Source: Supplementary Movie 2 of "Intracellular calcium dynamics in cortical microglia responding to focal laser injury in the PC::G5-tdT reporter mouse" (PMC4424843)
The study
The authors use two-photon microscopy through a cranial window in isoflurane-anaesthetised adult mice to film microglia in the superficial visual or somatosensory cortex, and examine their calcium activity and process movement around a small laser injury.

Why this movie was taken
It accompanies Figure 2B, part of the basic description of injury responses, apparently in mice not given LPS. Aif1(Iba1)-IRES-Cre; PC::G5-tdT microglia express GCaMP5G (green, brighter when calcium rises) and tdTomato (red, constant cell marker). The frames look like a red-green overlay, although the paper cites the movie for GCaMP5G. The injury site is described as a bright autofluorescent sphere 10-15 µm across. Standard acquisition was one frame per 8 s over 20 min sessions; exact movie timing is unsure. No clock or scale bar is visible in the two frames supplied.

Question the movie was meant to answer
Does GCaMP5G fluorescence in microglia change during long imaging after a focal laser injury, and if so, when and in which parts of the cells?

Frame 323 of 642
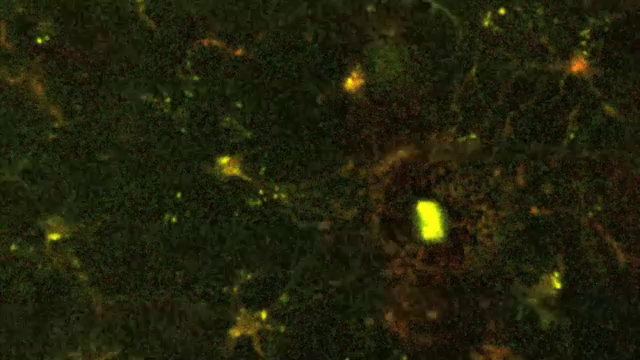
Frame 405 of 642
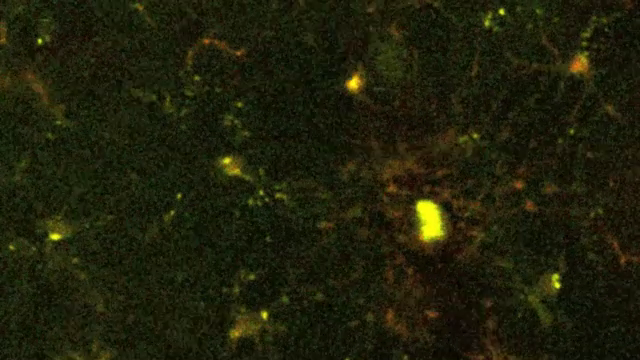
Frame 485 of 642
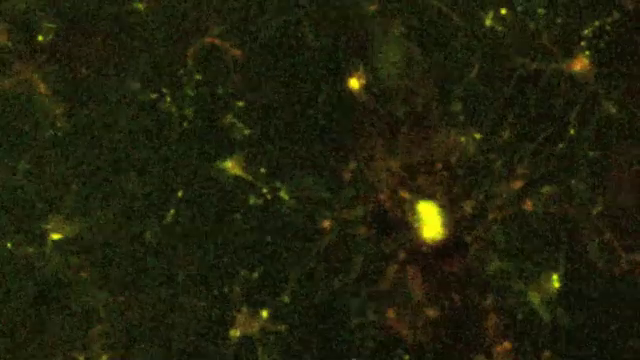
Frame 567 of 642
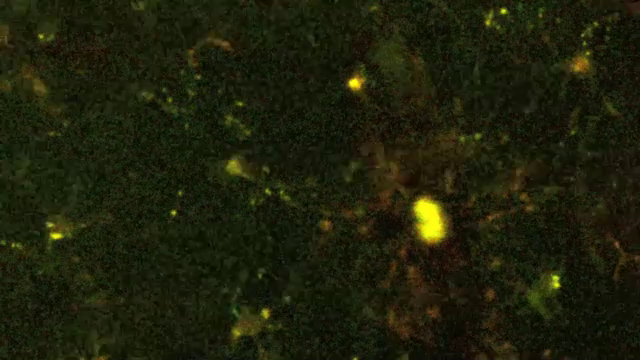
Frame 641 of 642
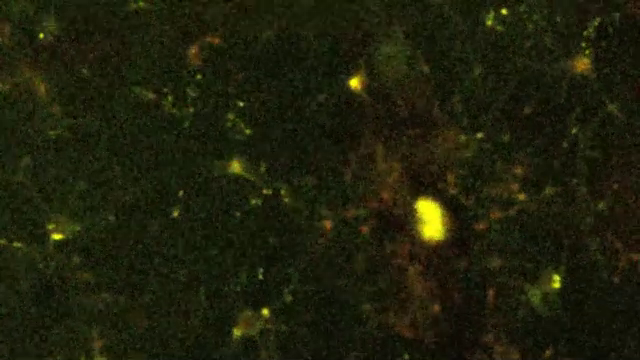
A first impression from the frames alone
Noted calcium transients cluster after the process ring reaches the core. The four transients in the notes all come after first apparent contact near frame 405, whereas the long convergence phase has none in the somata or main branches. This could mean that contact with damaged tissue, debris uptake or a later secondary signal triggers calcium, rather than calcium steering extension. The sample is one movie with few events, and imaging exposure itself might raise event rates late in a session.

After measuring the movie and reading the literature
Late calcium flashes after microglia reach the burn
In this movie all five clear calcium flashes, from three brain immune cells, come at or after the cells' arms close on a laser burn, but in a second untreated burn four of eight flashes come before the arms arrive, and the paper already discusses flashes in relation to contact.

First, what counts against the finding. Contact is not required for calcium flashes in untreated microglia: in Movie 3, four of eight clear flashes near the burn, in two of five active cells, come before the ring of processes arrives. The test that could show a contact effect, an unburned session of equal exposure, is not available. No blocker or debris marker was used in these two movies, so cause is untested.

What is seen in this movie is real. Five green events from three cells stand well above baseline, with smaller red changes: star cell (409-425), paired cell (473-479 and 601-603), two-granule curved process (545-573) and a straight process to the rim (593-603). Copies placed earlier were recovered every time at full size, though half-size copies of the weakest were not.

Arrival of processes at the core, remeasured with the correct centre, is spread over frames 307-395 in six clean sectors; the western sectors are blurred by drift and fill by 411-435. Five of five events therefore fall at or after arrival, as the first reader said. The star event begins about at arrival, which favours contact; the paired and two-granule events lag by minutes, which does not. Three cells and a cut-off chosen afterwards give chance odds of about 0.05-0.13.

The clearest counter-example is the Movie 3 cell below the burn. It flashes three times, by frame 223, while the ring's inner edge is 50-74 pixels from the core; background and red stay flat. The top cell fires just before contact. Movie 6, under LPS, has waves hundreds of frames before closure. Movie 7 goes the other way, with flashes after crowding.

The silence of early convergence is uncertain. Star and top cells start green and lose green faster than red, but the paired cell does so no more than one distant cell, and the supplement shows red also fading steeply in that cell.

The paper holds most of this. Fig. 2B plots the 473, 593 and 601 events; the text gives 110 of 182 (60.4%) in close apposition to the lesion and offers contact or a diffusible factor as cause; Fig. 3E spreads control events over the session; Supplementary Fig. 1 shows late events in naive surveillant cells. The commitment: lesion-associated, sparse signalling, likelier near the burn, contact not necessary (about 60%). What remains new is only the per-cell alignment in two burns.

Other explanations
A) Contact or debris uptake triggers some events: about 25% as a contributor. For: star event about at arrival; Movie 3 process loop (517-531, 577-619) and Movie 7 processes fire while apposed to the core. Against: paired and two-granule lags of minutes; Movie 3 bottom cell. Uptake is not visible.
B) Small-sample chance is enough for the cluster in this movie: about 45% (overlaps with the main explanation). For: 3 cells, p 0.05-0.13; Fig. 3E-F spreads control transients over 0-20 min, mean about 9.
C) Laser exposure or anaesthesia raises late rates: about 10%, not testable here. For: Supplementary Fig. 1 shows two transients at 16 and 19 min in naive surveillant microglia, and isoflurane raises process calcium in PMC7402678. Against: only 4% (5/116) of resting cells fire per session.
D) Detection bias: under 5% for full-size events (16/16 recovered). Half-size paired-left events would be missed (0/16).
E) Motion or focus: under 5% for the late events, since green exceeds red and only one cell or branch changes. Not excluded for the early fading.

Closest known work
Nearest: PMC4424843, the source (opened). Same: this movie, late transients, contact-or-diffusible-factor idea, larger counts. Left over: per-cell alignment to arrival in two untreated burns, a refinement.
PMC5713335 (opened, passages): review; transients mostly in processes extending to the lesion; no contact alignment in passages read.
PMC13206805 (opened, passages): fish macrophages fire within about 50 um of a wound, apyrase-sensitive, no clear link to chemotaxis or phagocytosis; same proximity idea, other cell and animal.
PMC7402678 (opened, passages): calcium most associated with extending processes; no burn.
PMC6386999 (opened, passages): ATP-induced containment and UDP calcium responses, not aligned to contact.
Eichhoff 2011: known only through citation, not opened.

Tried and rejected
Withdrawn from my first draft: contact at 285-369 and the 3, 8 and 5 min lags. Main-movie sector times in checks, and front distances and Movie 6 sectors in checks, used wrong core centres; a check replaces them. Far-cell boxes in checks missed some somata; a check replaces them, and removes the paired cell from the early-calcium claim. The frame-339 star rise did not survive. The G-minus-R detector followed moving red processes; the stricter one gave 59 positive against 20 negative peaks, so lone weak peaks are not counted. A weak Movie 3 left-cell rise at 147-157 (5 SD) is left out. Movie 1 could not be aligned (correlation about 0).

